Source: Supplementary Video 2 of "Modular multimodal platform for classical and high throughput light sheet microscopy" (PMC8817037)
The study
The authors build a light-sheet fluorescence microscope with interchangeable illumination, detection and sample-mounting modules, and try it on zebrafish embryos and larvae, mouse embryos and 3D cell cultures.

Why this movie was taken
It is an example of the "Classic" mode, used for time-lapse imaging of one living sample. A zebrafish embryo expressing GFP:actin is lit from both sides at once by vertical light sheets and scanned through them. Two opposing objectives collect front and back views, which a knife-edge mirror places on one camera chip. No drug or wound treatment is described. Panel a: the two detected views, one above the other (in the related figure the front view is on top). Panel b: the two views fused into one dataset. Panel c: the fused dataset with colour coding depth, not different markers; the colour bar gives the scale in frames. Scale bar 100 µm. The frame interval, total duration and starting age are not given for this movie, and no clock is printed.

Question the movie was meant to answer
How do the shape of the embryo and the distribution of the actin signal change over time, and what does each view, and their fusion, show?

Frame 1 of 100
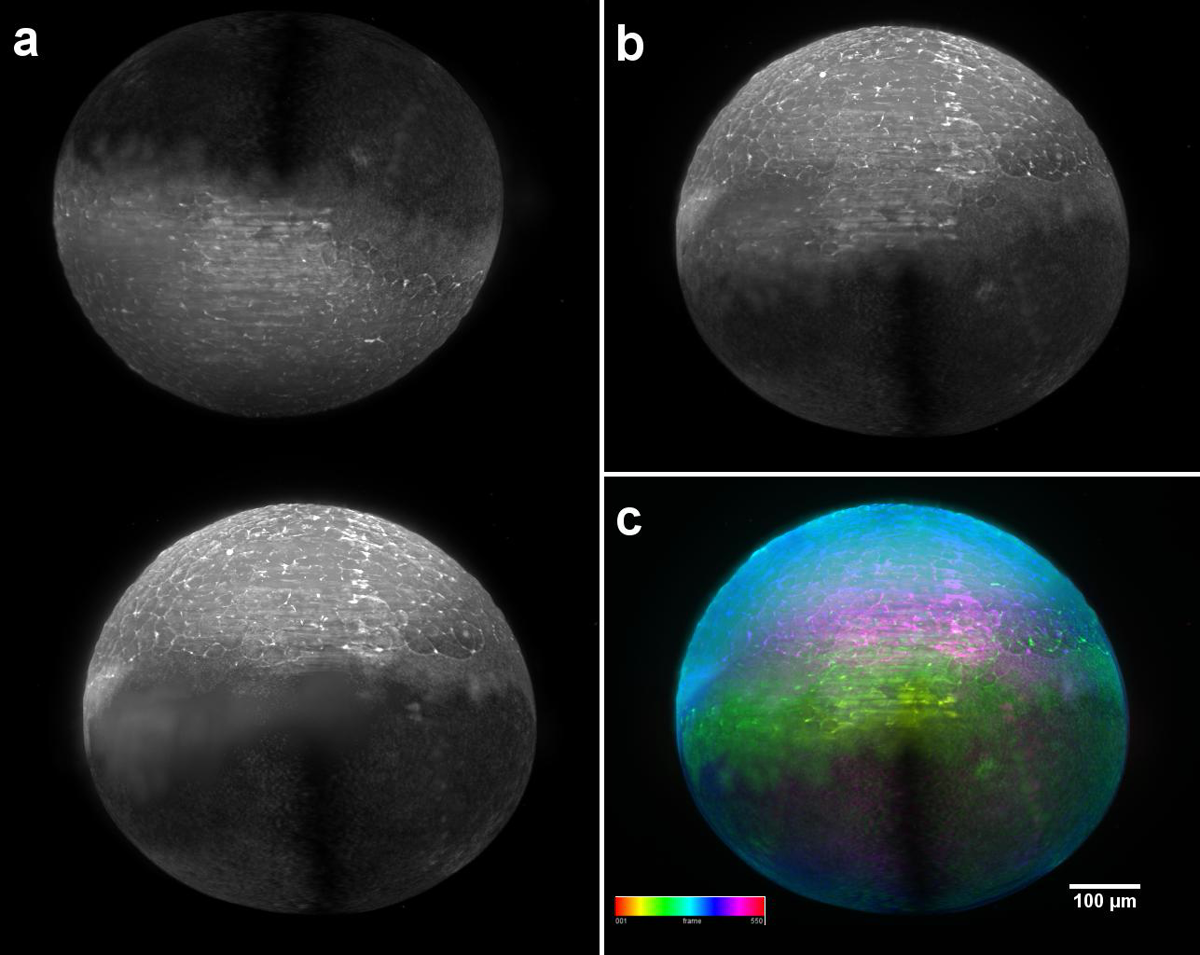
This is a zebrafish embryo in epiboly, when a cap of cells, the blastoderm, spreads from the animal pole over one large yolk cell. The polygons outlined by GFP:actin are most likely enveloping-layer cells, the thin outer epithelium, whose cortical actin marks their borders; deeper cells lie beneath. In other zebrafish work, this epithelium is attached at its margin to the yolk syncytial layer, where actomyosin contraction and flow help pull it vegetally while microtubules and deep-cell intercalation contribute. The movie follows unperturbed development, asking how far the sheet advances and how embryo shape and actin change.

The blastoderm now covers very roughly half of a nearly round embryo, about 650 µm across, suggesting mid-epiboly, although no age is given. Actin is strong across the cellular cap and weak over the uncovered yolk. No continuous actin band stands out at the margin yet. The margin sits farther vegetally in the front view, which is inverted, than in the back view, probably because the animal-vegetal axis is tilted; fusion and depth coding show these as two faces of one cap. The horizontal streaks and dark midline wedge probably reflect uneven illumination, so they should not be read as actin fibres or an actin-free zone.

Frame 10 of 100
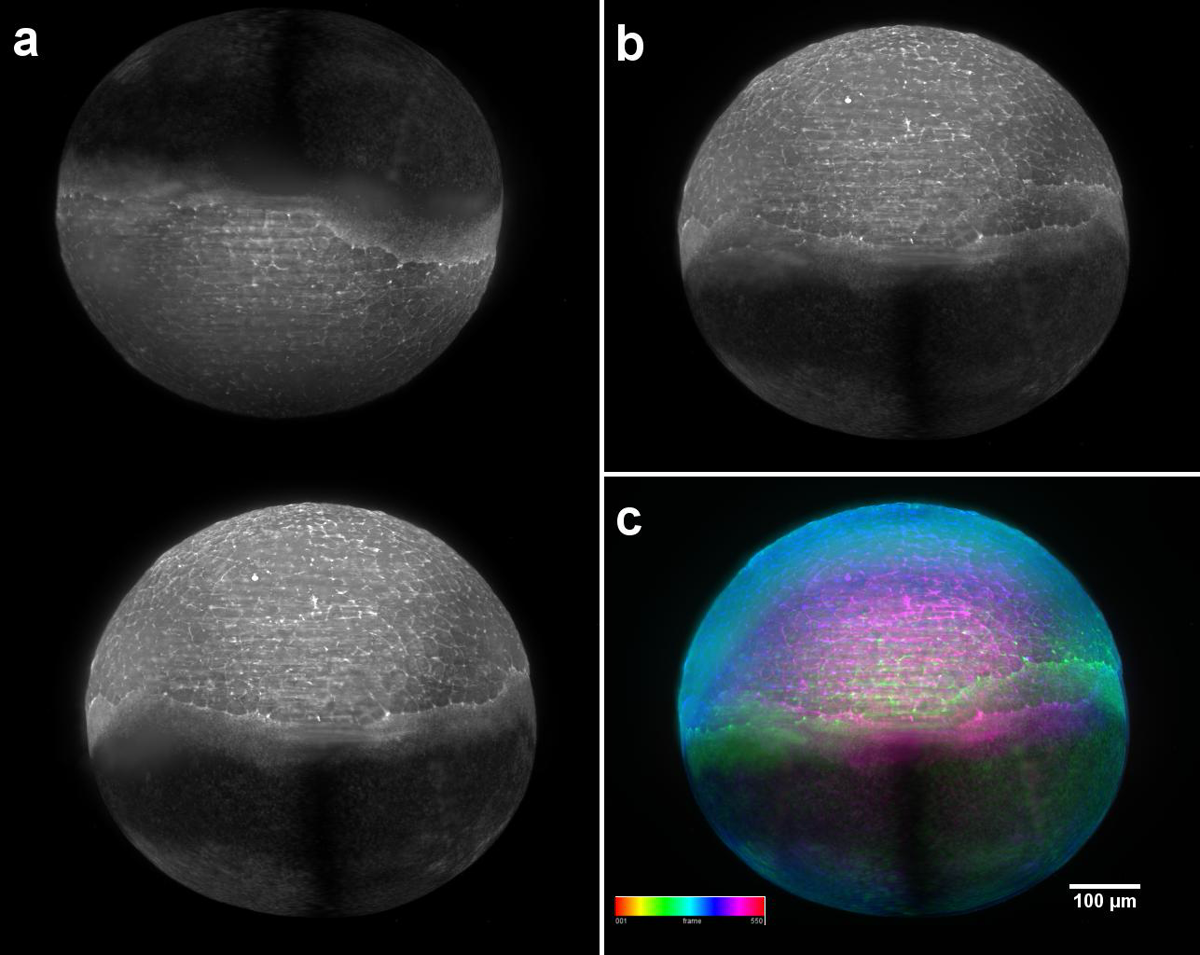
The enveloping layer is still spreading over the yolk cell, and its leading edge is becoming organised in actin. On the back face the margin has moved roughly 80-90 µm vegetally, while on the front face it has moved little in the middle and somewhat more on one side. A bright spot high on the back of the cap also shifts toward the margin by about 35 µm, so part of the back-face gain is probably the embryo rolling and lessening its tilt. Because the front margin did not retreat, rolling alone does not explain the change, and true epiboly contributes.

By frames 9-10 the edge cells show a bright, scalloped line of GFP:actin, with a hazier band on the yolk just ahead. The line fits cortical actin at the attached margin, and the band is probably the external yolk syncytial layer, where an actomyosin band is known to form and pull. Its lumpy border has smoothed, suggesting this zone is being gathered in, but tension is not measured here.

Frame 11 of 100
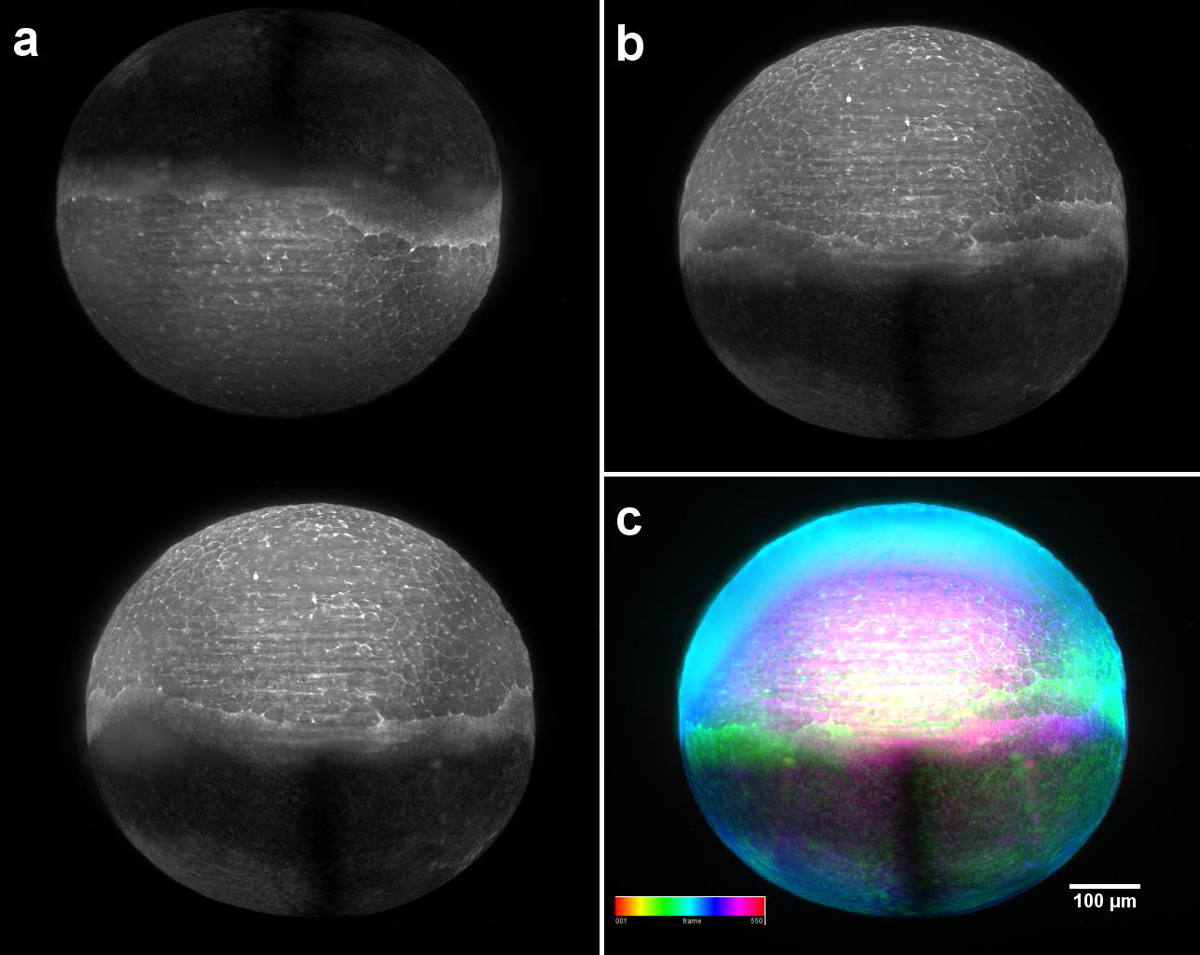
Epiboly continues unevenly, with the lagging sector of the enveloping layer catching up. On the right of the front face, the scalloped actin edge moves about 25 µm vegetally, visible in both the front view and the fusion, while the front's left side and the centre of the back barely move. The whole margin therefore becomes more level. Two bright spots on the back of the cap stay almost still, so rolling is unlikely to explain most of this local gain. Marginal cells there probably spread and are pulled over the yolk, but one interval cannot separate these contributions.

The edge keeps its actin-rich border and the hazier band ahead, consistent with continued coupling to the yolk syncytial layer. The enveloping-layer polygons look sharper on the flanks, though focus could contribute. The jump in depth-coded brightness is display scaling, not actin accumulation, because the detected views and the grey fusion do not brighten comparably.

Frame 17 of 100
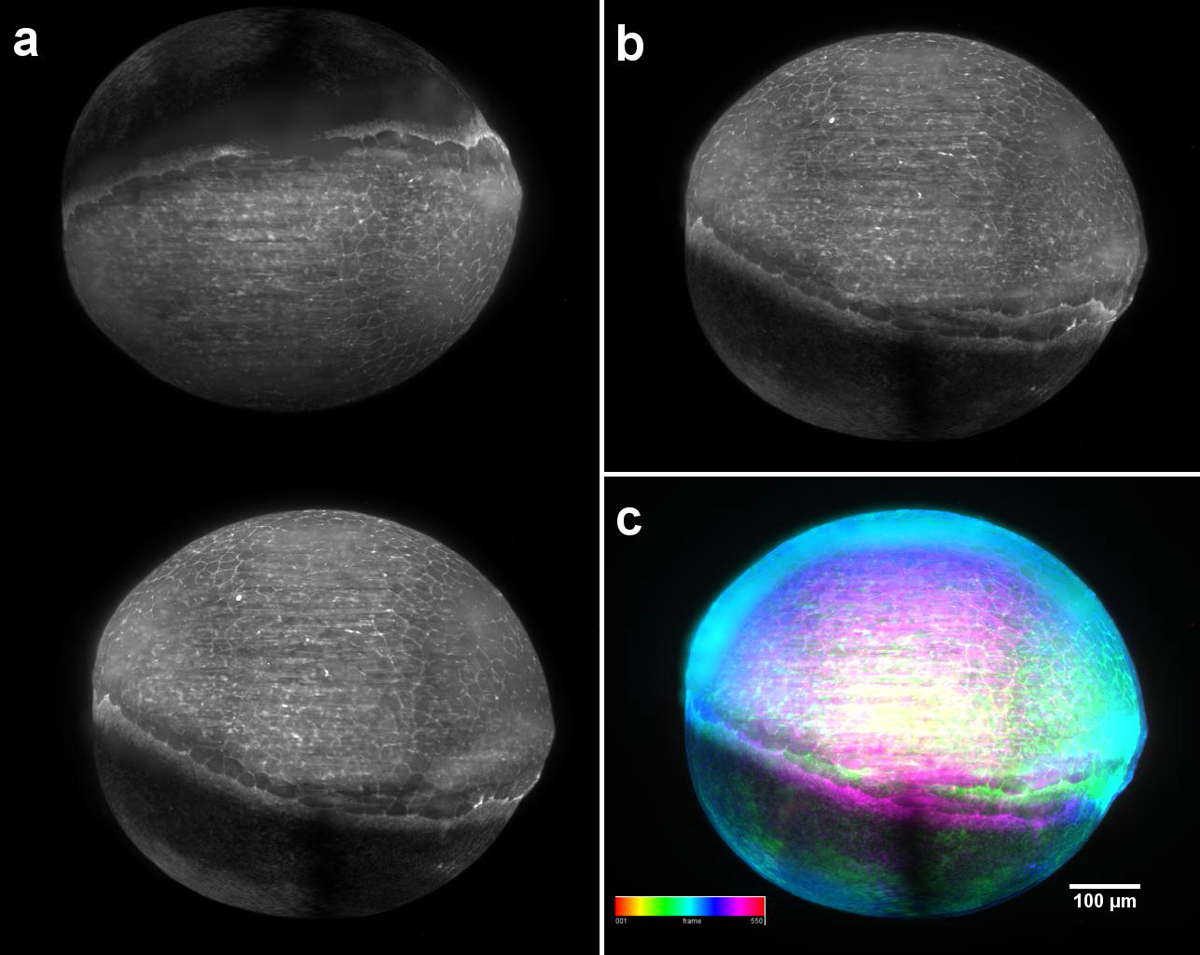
The enveloping layer advances fastest on one flank, and that side has gone from lagging to leading. On the right, the actin edge moves roughly 150 µm vegetally in both views while the left hardly gains, so the levelling seen earlier was only transient. Some left-side retreat in the front view, late in the interval, implies that the embryo also tilts. A bright spot on the back cap shifts only about 40 µm, leftward and toward the margin, which a simple in-plane turn would not produce, so real spreading or tissue deformation probably contributes.

The embryo also becomes lopsided, with the blastoderm bulging on the right just behind the margin. This could be thickening by gathered deep cells, perhaps the shield, or yolk displaced by marginal constriction.

Large, dark-centred cells now line the edge, probably enveloping-layer cells ahead of the deep cells. The hazy yolk band in front has narrowed, strengthening the idea that the external yolk syncytial layer is contracting.

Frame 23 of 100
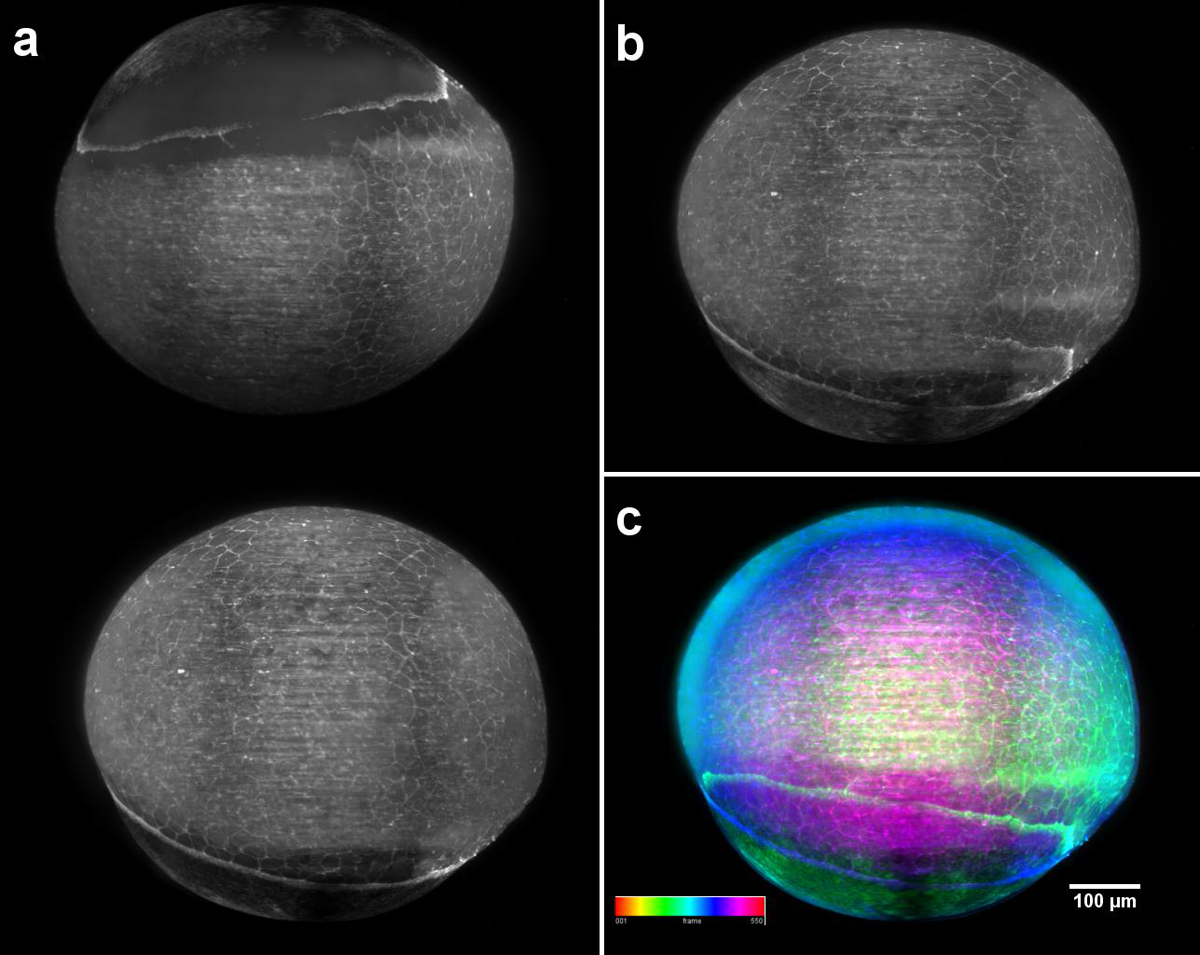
The enveloping layer has passed the equator and now closes from both faces while its margin tightens. The edge moves roughly 100 µm vegetally along the back and left flank and about 40 µm in the front centre; advance on both faces means rolling alone cannot explain it. The left side has caught up. A bright spot on the back cap travels steadily toward the margin and leftward, about 135 µm in all, consistent with tissue spreading plus some rotation.

Between about frames 18 and 21, the scalloped edge straightens into a thin, nearly continuous GFP:actin line, and most of the hazy yolk band ahead disappears. The external yolk syncytial layer has probably been gathered into this border. The embryo's outline pinches at the ring, which suggests circumferential tension.

On the front, a clear zone some 45–60 µm wide opens between the grainy cap and the actin edge. The enveloping layer is probably outpacing the deep cells, although tilt or uneven lighting could exaggerate the gap.

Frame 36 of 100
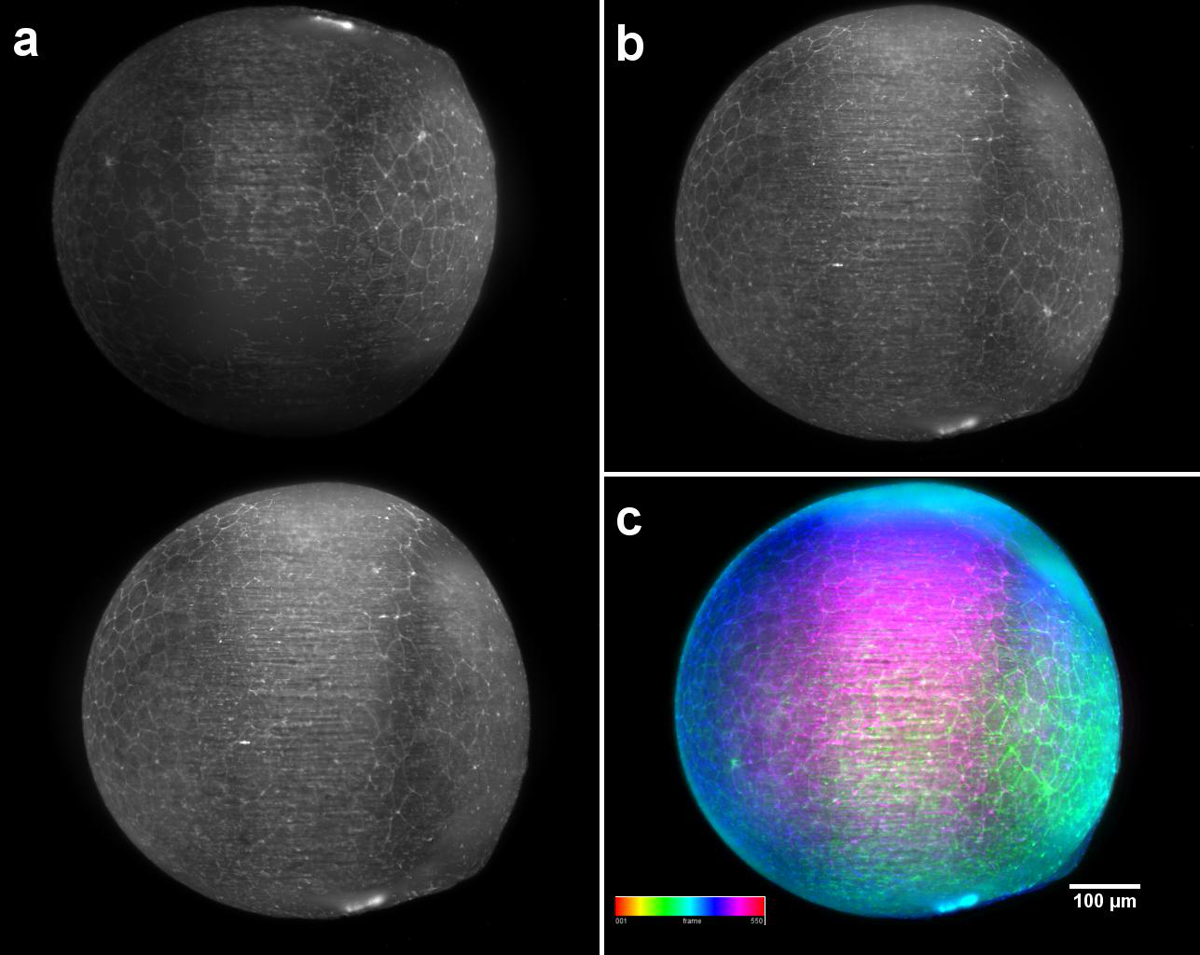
The enveloping layer nearly finishes epiboly, drawing its actin-rich margin shut over the vegetal pole like a purse string. The ring, seen almost edge-on, narrows from about 520 µm to a bright spot or streak about 60 µm across, fastest around frames 25–32 and slower after that. This fits circumferential actomyosin contraction, with the brightening probably reflecting concentrated actin. A small remaining opening cannot be excluded.

As the constriction moves off the yolk's widest part, the embryo becomes rounder. Closure ends off-centre, beside the bulging flank, so uneven margin advance and rotation probably both contribute; a tracked bright spot on the back moves about 135 µm vegetally and rightward. The bulge persists, consistent with thickened dorsal tissue, though no dorsal marker confirms this.

The clear zone behind the margin disappears, so deep cells probably caught up, although foreshortening also hides it. On the front, large polygons stand out, and by frame 36 star-like actin foci join several borders, possibly sites of cell extrusion or junction remodelling.

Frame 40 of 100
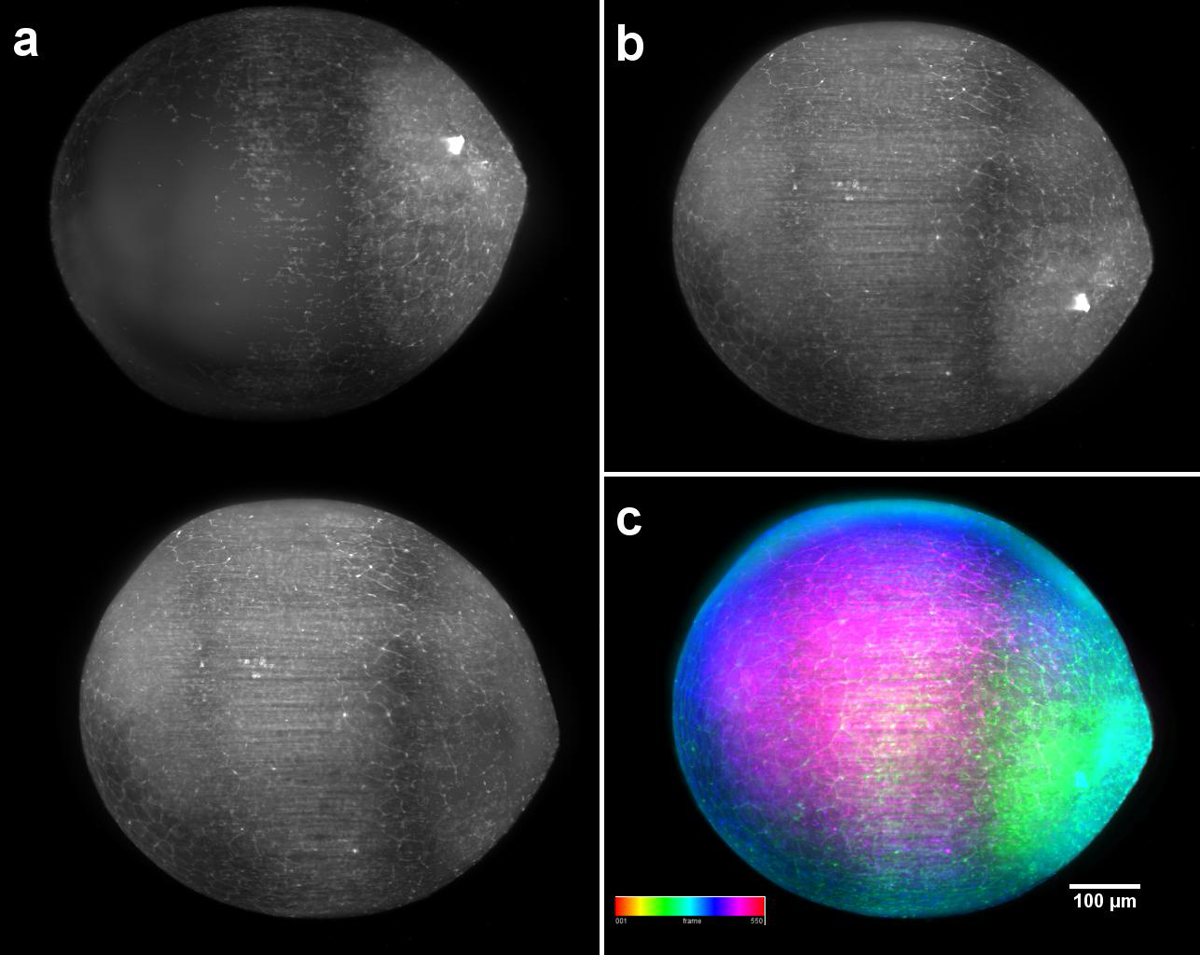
The enveloping layer has now essentially sealed the vegetal pole, and the embryo is leaving epiboly for tail-bud formation. As the embryo rolls, the closure site comes from the edge onto the front face; seen more squarely, the GFP:actin is one compact, angular patch about 30 µm across with no visible opening. This strengthens the purse-string reading and makes a remaining hole less likely, though a tiny one would not be resolved.

The patch and the neighbouring bulge turn together, fastest over frames 38–40, so their displacement is mostly whole-embryo rotation. Different epithelium comes into view, so the disappearance of the large polygons is not evidence of remodelling.

The embryo's outline also lengthens from nearly round to about 690 × 600 µm, tapering at the bulge. Dense, granular tissue around the closure site is probably deep cells gathering into the tail bud, with convergence and extension likely contributing, although the changed orientation may exaggerate the elongation.

